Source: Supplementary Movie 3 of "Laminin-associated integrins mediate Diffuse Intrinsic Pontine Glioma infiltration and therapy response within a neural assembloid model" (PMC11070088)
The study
The authors work with patient-derived cultures of Diffuse Intrinsic Pontine Glioma (DIPG). They place tumour spheroids on plastic coated with different extracellular matrix proteins, or fuse them to human neural organoids, and ask how matrix proteins and their integrin receptors affect tumour cell behaviour and response to treatment.

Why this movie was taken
It is one of a set of four comparing coatings (laminin, fibronectin, collagen-IV, collagen-I). Here one spheroid of SU-DIPG-XIII-FL cells, a culture from a frontal lobe metastasis, with no integrin knockdown, was placed on flat tissue culture plastic coated with collagen-IV (50 µg/mL). It is a single panel of brightfield imaging with no fluorescent marker, taken on an inverted microscope with a live-cell incubator and a 20X objective. Frames are 20 min apart over 24 h (73 frames); no clock is printed. Scale bar 200 µm.

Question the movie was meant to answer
How do the spheroid and its cells behave on a collagen-IV surface over a day, in terms of attachment, shape and movement?

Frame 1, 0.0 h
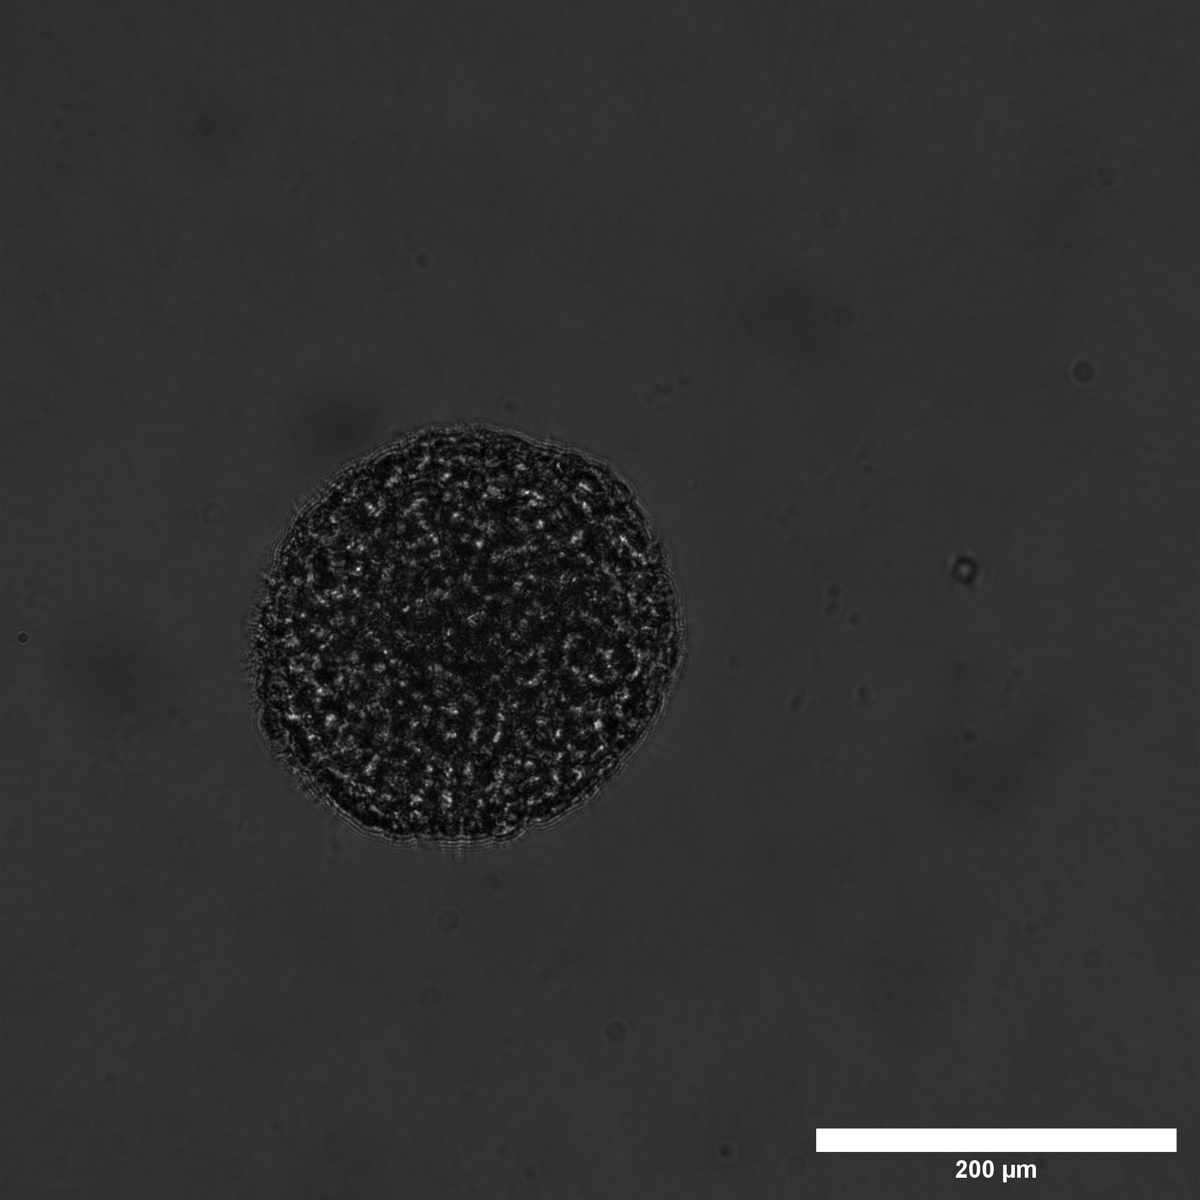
The tumour cells here are held together as a ball of densely packed DIPG cells, grown from a frontal lobe metastasis and now resting on collagen-IV, a network-forming protein of basement membranes that in the brain surrounds blood vessels. Within such a spheroid, cells grip one another through cadherins and other adhesion molecules, and cortical actomyosin tension keeps the surface rounded. On a matrix they can recognise, integrins (for collagen-IV, typically α1β1 and α2β1) cluster, recruit talin and link to actin, so that edge cells can extend protrusions, pull and crawl outward. The experiment therefore sets cell-cell cohesion against cell-matrix adhesion: if collagen-IV is engaged strongly, the ball should flatten and shed migrating cells; if not, it should stay round and perhaps drift.

At the start, cohesion dominates. The spheroid is nearly circular, about 230 µm across, with a smooth boundary and no protrusions or escaped cells on the surrounding surface. Its centre transmits least light, as expected where the ball is thickest, so it has not flattened. Individual cells cannot be resolved inside it. Contact with the coating may already have begun underneath, but a single brightfield frame cannot show whether integrins are bound.

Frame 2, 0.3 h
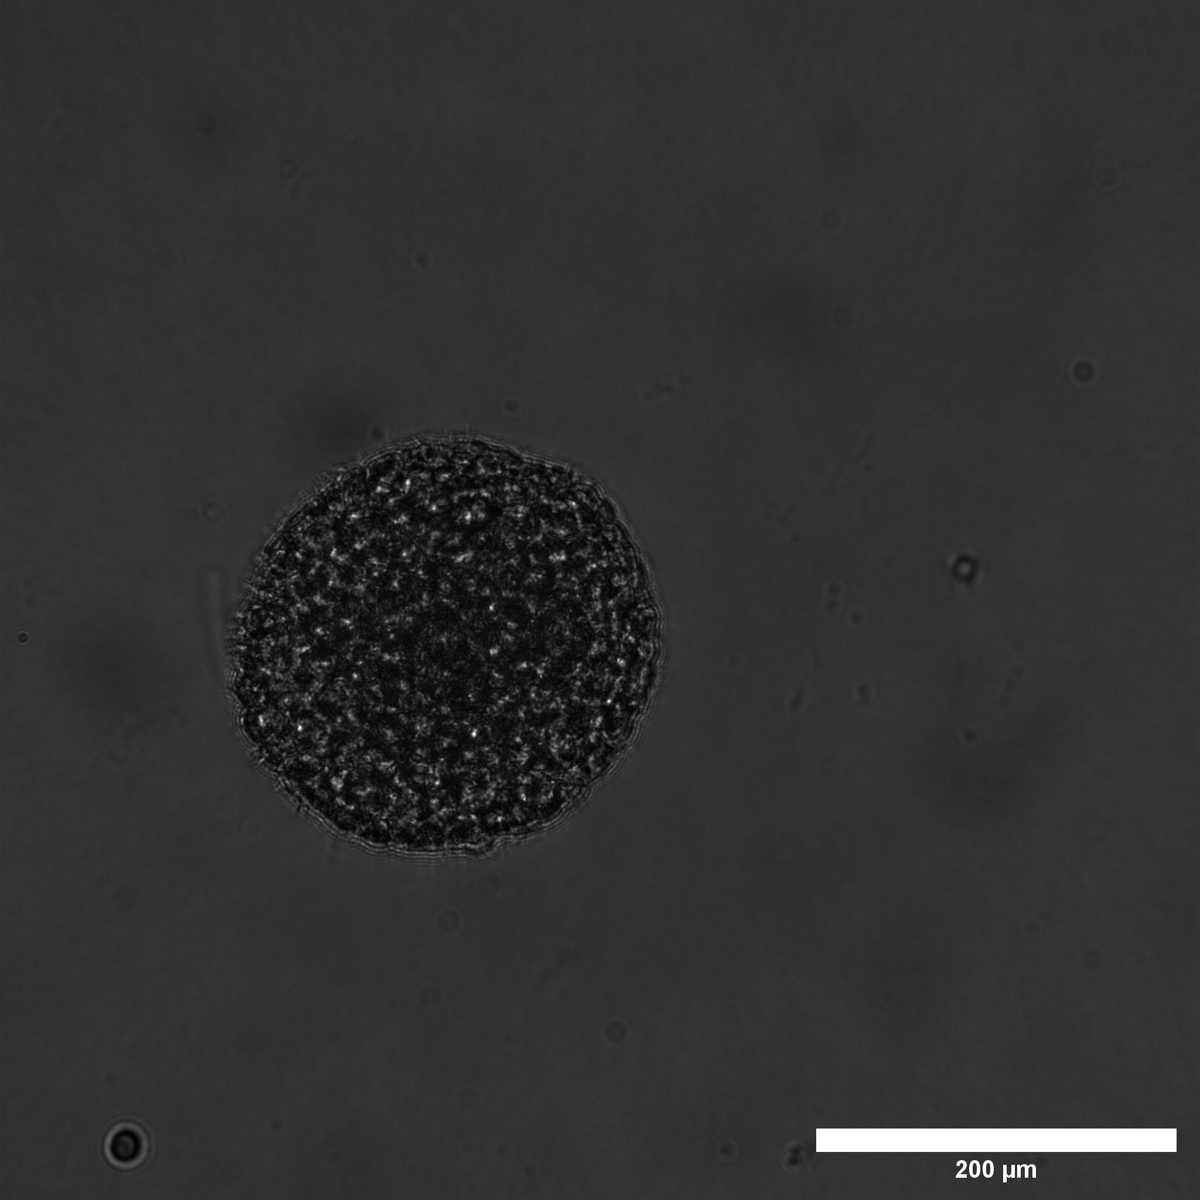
The spheroid is not yet firmly anchored: it has shifted as one body by roughly 12 µm in 20 minutes, while small marks around it stayed in place. Its diameter remains near 235 µm and its outline smooth, with no protrusions or cells escaping onto the coating, so cohesion still outweighs any pull from the matrix. Moving this far without a visible leading edge points to passive sliding or rolling, probably from medium currents or settling after plating, rather than integrin-driven crawling. The bright texture inside has also rearranged, which would fit rolling, although cell movement within the ball or a small focus change could do the same.

Integrins may be forming early, weak bonds with collagen-IV underneath, but these evidently do not hold the spheroid in place. A separate round body, perhaps a loose cell, has appeared well away from it; nothing shows that the spheroid shed it.

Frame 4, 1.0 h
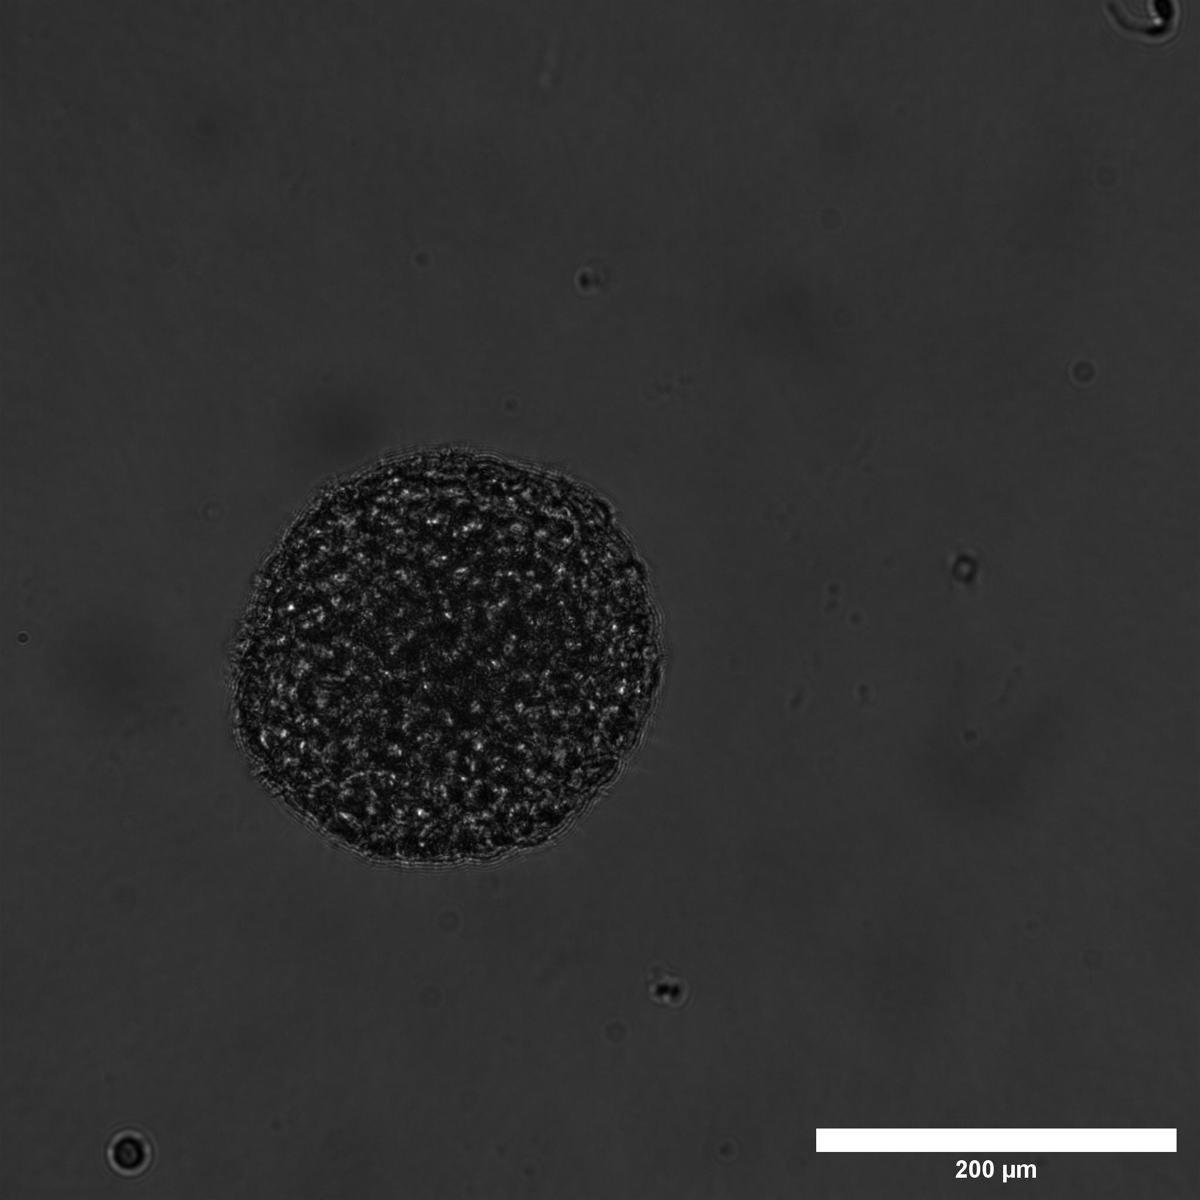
The spheroid's drift is slowing, as expected if it is settling or beginning to gain hold of the collagen-IV. It moved about 7 µm in the first 20 minutes but only about 1 µm in the next 20, in contrast to roughly 12 µm earlier. Loose bodies nearby are still shifting, so the medium is probably not fully still; weak early integrin bonds could be resisting it, but friction or fading currents would look the same.

The surface cells have not begun to spread. The spheroid remains about 235 µm across and near circular, with shallow bulges at its rim, probably single cells, and no protrusions on the coating. Cell-cell cohesion and cortical tension still set its shape.

Its internal texture keeps changing even as displacement nearly stops, which weakens the earlier idea of simple rolling across the surface. Turning in place, cells shifting within the ball or a focus change remain possible.

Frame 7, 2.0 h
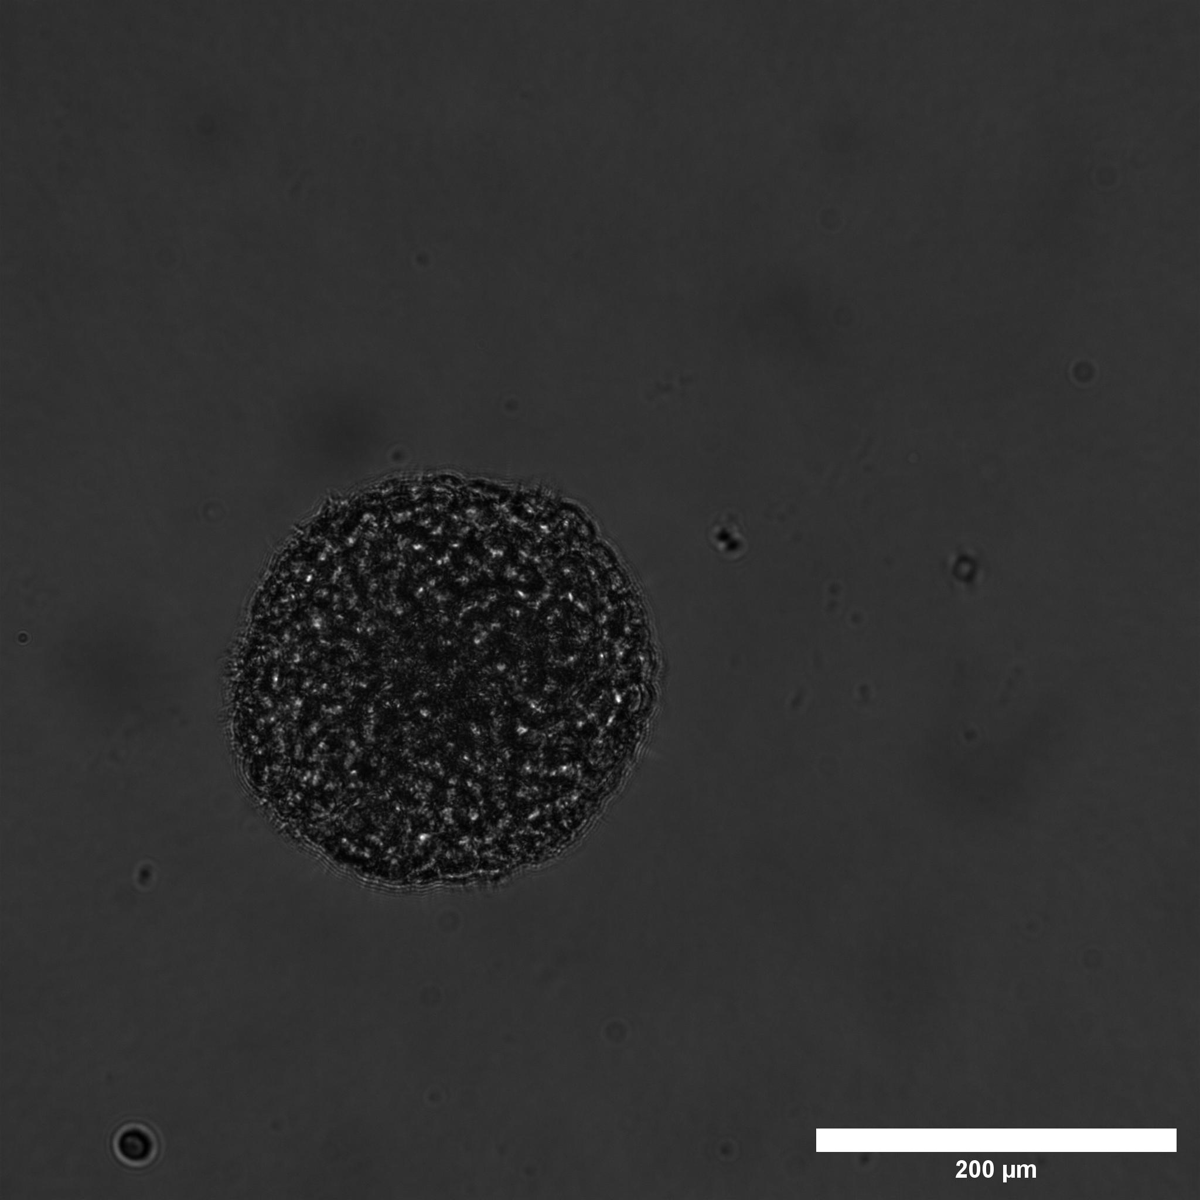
The spheroid is still not firmly held by the collagen-IV. It moved about 13 µm over the hour, mostly as one body, and sped up toward the end: roughly 2, 4 and then 8 µm in successive 20-minute steps. The slowing noted at 1.0 h was therefore a pause rather than the start of lasting attachment.

A paired loose body, which looks like the same one throughout, travelled some 250 µm in nearly the opposite direction, so one uniform current does not easily explain both. Flow that differs with height, or slow sliding or rolling under gravity, is possible. Coordinated traction by cells underneath cannot be excluded, but no leading edge supports it.

Cell-cell cohesion still dominates: the ball remains about 235 µm across and near circular, with no outgrowth or escaping cells. A rim bulge kept nearly the same bearing while the internal texture changed, which argues against much turning in the plane of the surface. A small roll, cell rearrangement or a focus shift remain possible.

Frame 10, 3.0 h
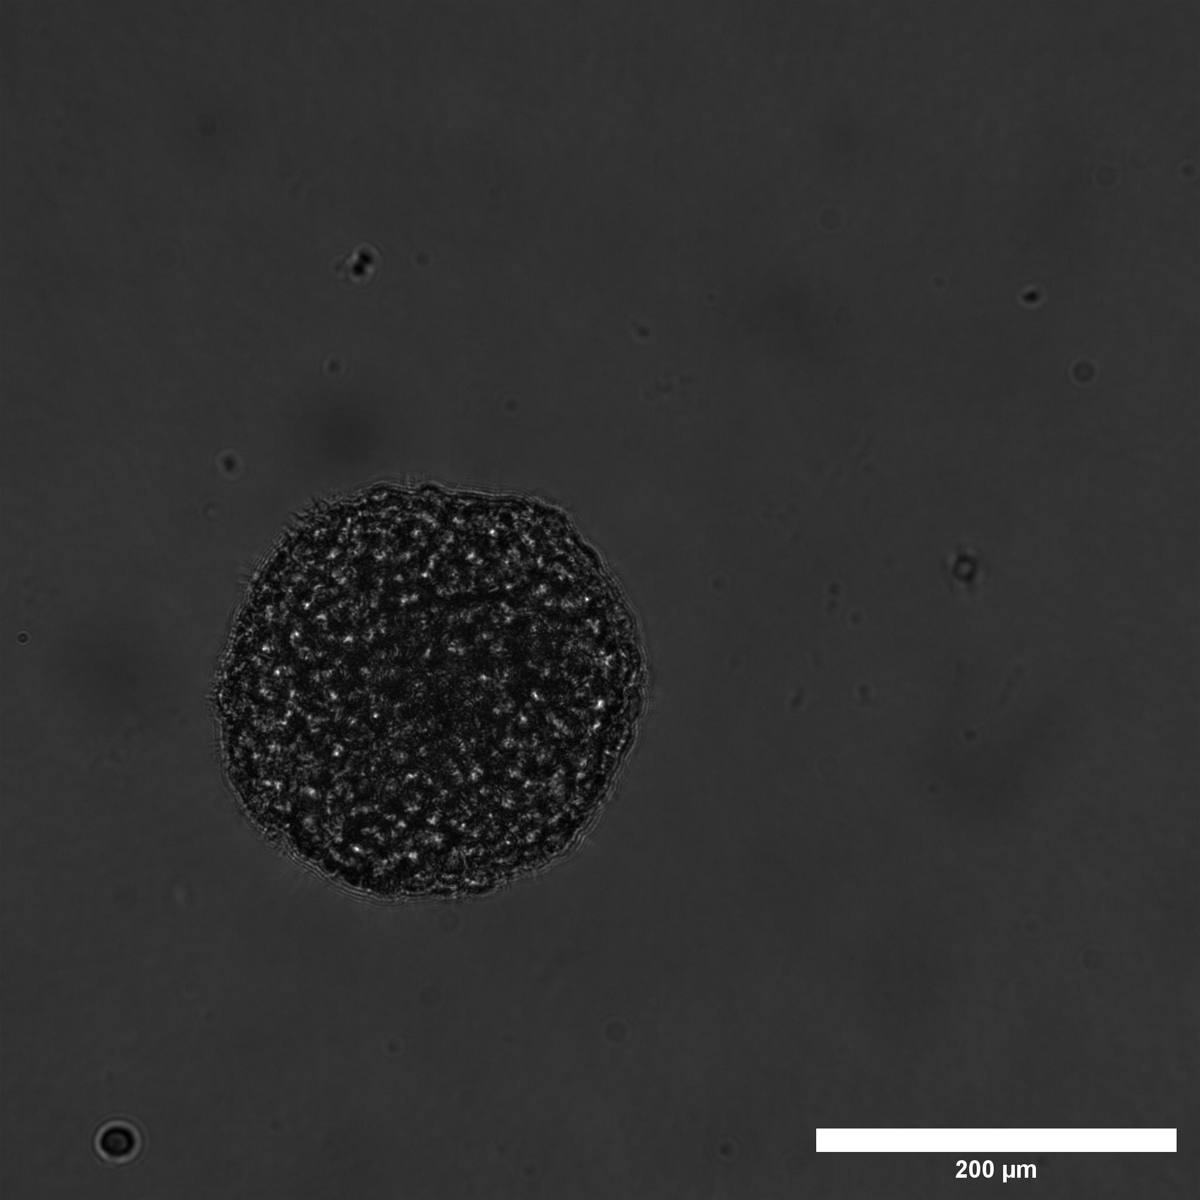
The spheroid remains loosely seated on the collagen-IV, but it is moving less. It shifted about 9 µm as one body over this hour, against 13 µm in the hour before, with most of the travel in the first 20 minutes (about 4, then 2 to 3 µm per step). A loose round body far from it moved about 10 µm in a broadly similar direction with the same fast-then-slow pattern, while small marks on the plastic stayed fixed. That shared timing favours passive movement in the medium over traction by the tumour cells. Weak integrin bonds may add drag, but slowing alone cannot show it.

Cohesion still holds the ball at about 237 µm, with no leading edge, protrusions or escaping cells. Its upper rim has become slightly more angular, perhaps from surface cells rearranging or a small tilt. A dark band inside appears to keep its orientation, which argues against extensive rolling, although the fine texture still changes.

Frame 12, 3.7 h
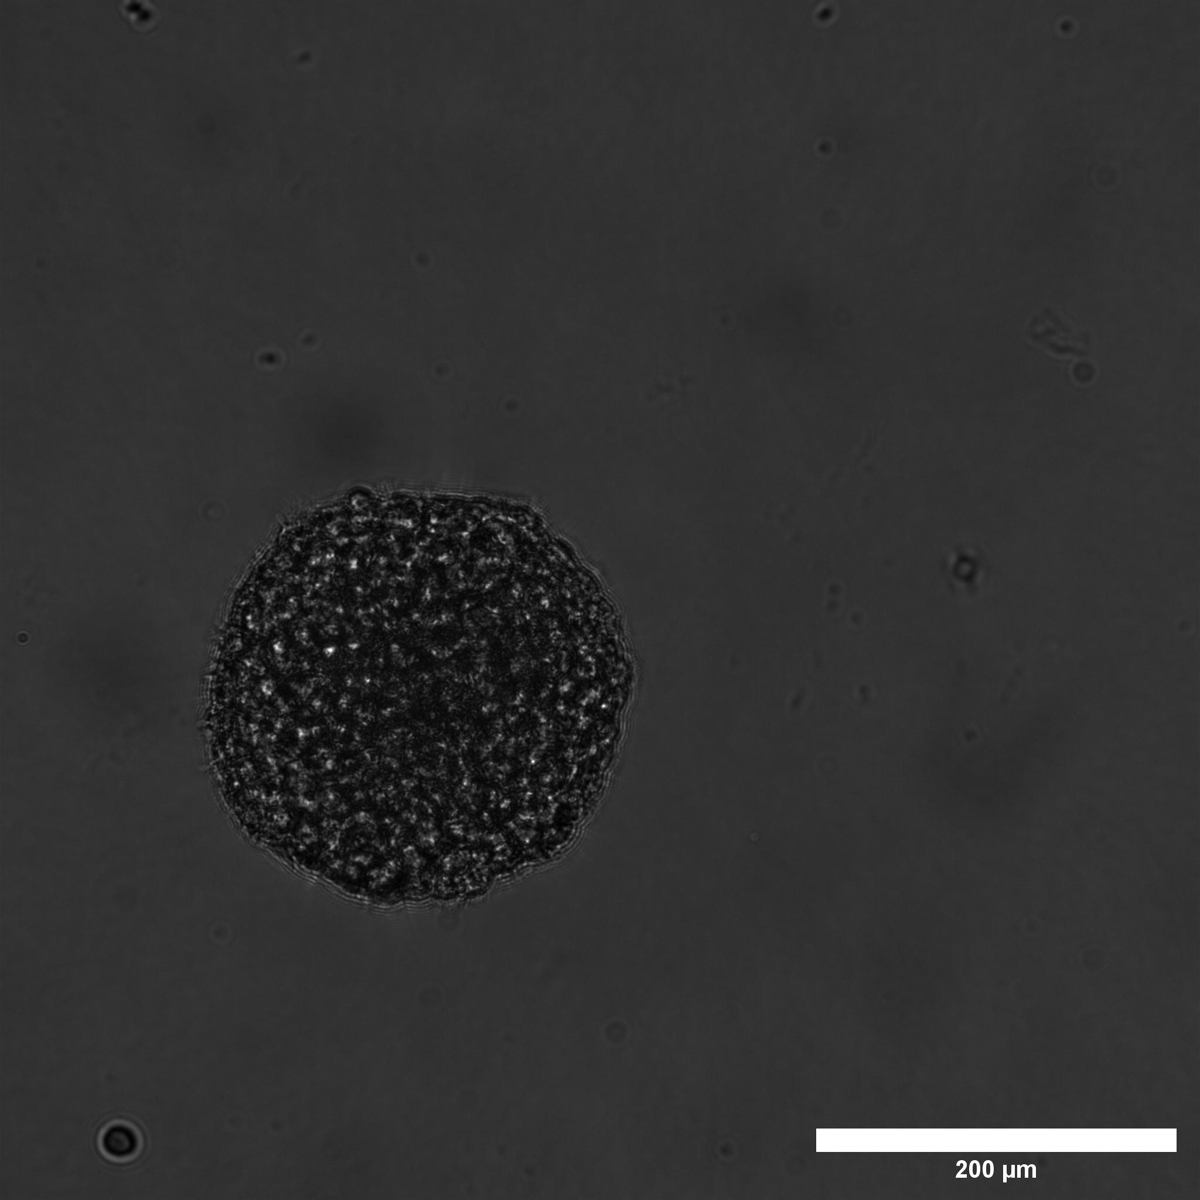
The collagen-IV contacts, if any have formed, still do not hold the spheroid in place. It slid another 8 µm or so in 40 minutes, at a fairly even 3 to 4 µm per step, so the slowing seen at 3.0 h did not continue. In the second step it also appears to have turned by a few degrees: its rim bulges, the flattened facet and some internal landmarks shifted together. That favours whole-body turning for at least part of this texture change. A broad, mature adhesion footprint should resist turning, though a small patch of contact could act as a pivot.

Two loose bodies travelled nearly 200 µm, in a different direction from the spheroid, while a round body far from it hardly moved. Uneven flow is probably pushing and twisting the ball.

Cohesion remains intact at about 235 µm across, with no spreading or escaping cells. One rounded bump now stands out more at the rim, perhaps a surface cell rounding up or blebbing.

